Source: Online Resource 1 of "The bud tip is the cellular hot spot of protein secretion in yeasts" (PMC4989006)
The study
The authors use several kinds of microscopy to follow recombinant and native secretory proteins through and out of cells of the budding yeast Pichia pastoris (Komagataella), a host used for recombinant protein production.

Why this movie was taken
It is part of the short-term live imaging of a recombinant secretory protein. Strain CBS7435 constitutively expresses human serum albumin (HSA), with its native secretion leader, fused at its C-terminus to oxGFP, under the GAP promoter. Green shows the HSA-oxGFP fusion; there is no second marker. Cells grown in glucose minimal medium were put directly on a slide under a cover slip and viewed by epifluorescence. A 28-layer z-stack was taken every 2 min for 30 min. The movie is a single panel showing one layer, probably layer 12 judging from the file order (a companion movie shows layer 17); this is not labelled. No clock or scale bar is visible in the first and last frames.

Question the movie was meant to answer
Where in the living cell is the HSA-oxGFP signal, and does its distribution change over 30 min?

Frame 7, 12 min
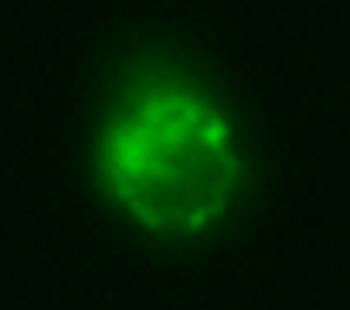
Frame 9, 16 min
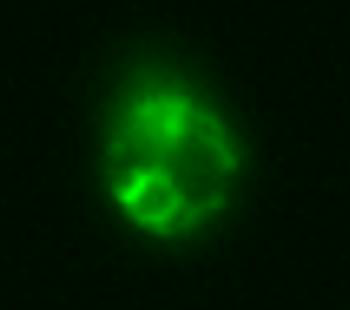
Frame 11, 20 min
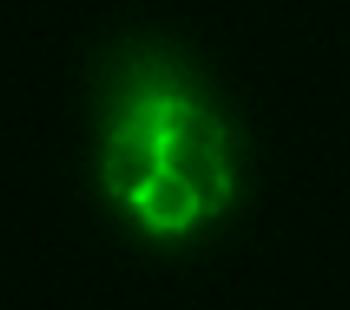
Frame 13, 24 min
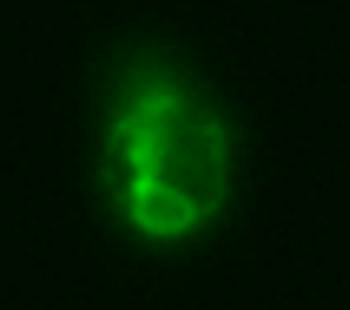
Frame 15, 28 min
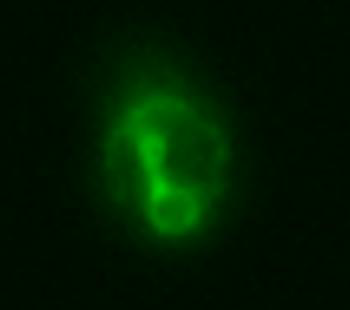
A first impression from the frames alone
The nucleus appears to elongate and form two lobes inside the mother before its bud-side lobe passes the neck. Frames: a closed ring is present at the end of the mother away from the bud at 16 min, and a strand toward the neck is clear at 20 min. Earlier notes on the companion layer place a stretched body within the mother at 14 min, a second ring still below the neck at 16 min, a figure-eight across the neck at 18 min and a column in the neck at 24 min. Established knowledge: in S. cerevisiae the nucleus normally lies at the neck and extends into the bud as anaphase begins, and a spindle that elongates entirely in the mother delays mitotic exit. Inference: this cell either begins anaphase in the mother and then threads one lobe through the neck over several minutes, or its spindle was briefly misaligned and corrected. The second would make it an unplanned view of spindle-position correction.

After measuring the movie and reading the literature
Yeast nucleus stretches in mother before entering bud
In one dividing yeast cell, the ring of secretory protein taken to mark the nucleus moves to the bud opening, stretches and becomes two rings while still inside the mother, and then extends into the bud, a sequence the authors already show and describe.

The observation is confirmed in one cell, and only when two layers are read together. It was not seen in the one other dividing cell I could follow (0 of 1), where stacks were 5 min apart: a round ring at the neck at 65-70 min, a dumbbell across it at 75 min.

In the main movie a ring appears at the far end of the mother at 16 min and a strand runs toward the neck to 28 min. Part of that sudden appearance is focus: main-layer sharpness jumps at 16 min. The companion layer of the same stacks shows a ring below the bud at 4-10 min, an oval at 12, a body about 3.3 µm long inside the mother at 14, a closed ring below the neck at 16, and a figure-eight across the neck at 18. At 16 min the two layers hold two rings in the mother, 1.5-1.7 µm apart in the plane. At 14 min the body has little waist, so two lobes are clear only at 16.

What is seen is ER cargo. Nucleus, anaphase and spindle are inferred. The deciding tests (DNA and spindle markers, the whole stack, more cells, an unilluminated control) cannot be run here.

Most likely this is ordinary closed mitosis: the nucleus was below the bud before it stretched, and its bud-side end was near the neck at 14 min. Two measurements go against a wholly routine reading. A threshold sweep puts the long axis about 48 degrees off the mother-bud axis at 14 min, falling to about 20-30 at 16, more than my hand-placed estimate. Entry was also slow: the bud/sub-neck signal ratio rose from 0.53 at 14 min to 0.67 at 18 and 0.81 at 30, and a lobe stayed below the neck to 26 min. Correction of spindle position is therefore not excluded, but the 14 min outlines are clipped at the neck, the 16 min angle uses another method, and turning began before elongation.

The source paper already reports the sequence: near the bud at 12 min, separation starting at 14, separated at 16 before the final movement to the bud, printed in Fig. 3. The layer names of the movies appear swapped relative to that figure.

The nearest outside paper, on O. polymorpha, shows with DNA and tubulin markers that 97.4% of early anaphase spindles lie in the mother and align around elongation; it lists P. pastoris as neck-positioned before anaphase. What is left is a question about tilt in one P. pastoris cell, not a finding.

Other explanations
1. Spindle misaligned at elongation onset, then corrected (about 17%). For: mismatch about 48 degrees at 14 min to 20-30 at 16, a trend from 8 min on. Against: bud-side end already near the neck; 14 min masks are clipped at the neck; two methods compared; tilt of an ER outline in single planes is not a spindle measurement; the turn began before elongation.
2. Second ring is ER or a vacuole outline, not nucleus (about 5%). For: no DNA marker; ring score not specific. Against: one stretched body at 14 min becomes two rings and then a figure-eight; the authors read it as nucleus plus perinuclear ER.
3. Focus artefact (about 3%). For: main-layer sharpness jumps at 16 min, so the sudden far ring there is partly the lobe entering that plane. Against: it does not make the long body at 14 min in the companion.
4. Light or cover-slip stress altered nuclear placement: untested, no control; it could act together with 1.

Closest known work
PMC4989006 (source, opened): same cell, same sequence in text and Fig. 3.
PMC5626484 (opened), nearest outside paper: Ogataea polymorpha, also methylotrophic. 97.4% of early anaphase spindles (n=38) lie entirely in the mother; alignment is corrected around or shortly after elongation, then a pole enters the bud. Same: elongation in the mother before bud entry, with turning. Differs: DNA and tubulin markers, many cells; its nucleus is not neck-biased, whereas P. pastoris is listed as neck-positioned.
PMC8627559 (opened): S. cerevisiae perinuclear ER enters large buds with the nucleus.
PMC9105162 (opened): O. polymorpha mitotic exit, background only.
PMC12584667 (abstract only): nuclear division in S. cerevisiae said to occur within the mother.
LEFT AS NEW: at most the tilt and its reduction in one P. pastoris cell, without a spindle marker.

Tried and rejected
Hole-filling segmentation of the lumen was leaky. A radial ring score did not separate rings from null points, and several of its minima sat at the search edge. Hand-placed angles were replaced by a threshold sweep, which gave a larger tilt. Outlines merge with the bud base, so 16 min contour lengths were not used. Cell a of Online Resource 3 was too coarsely sampled. A search for P. pastoris spindle imaging returned nothing relevant.

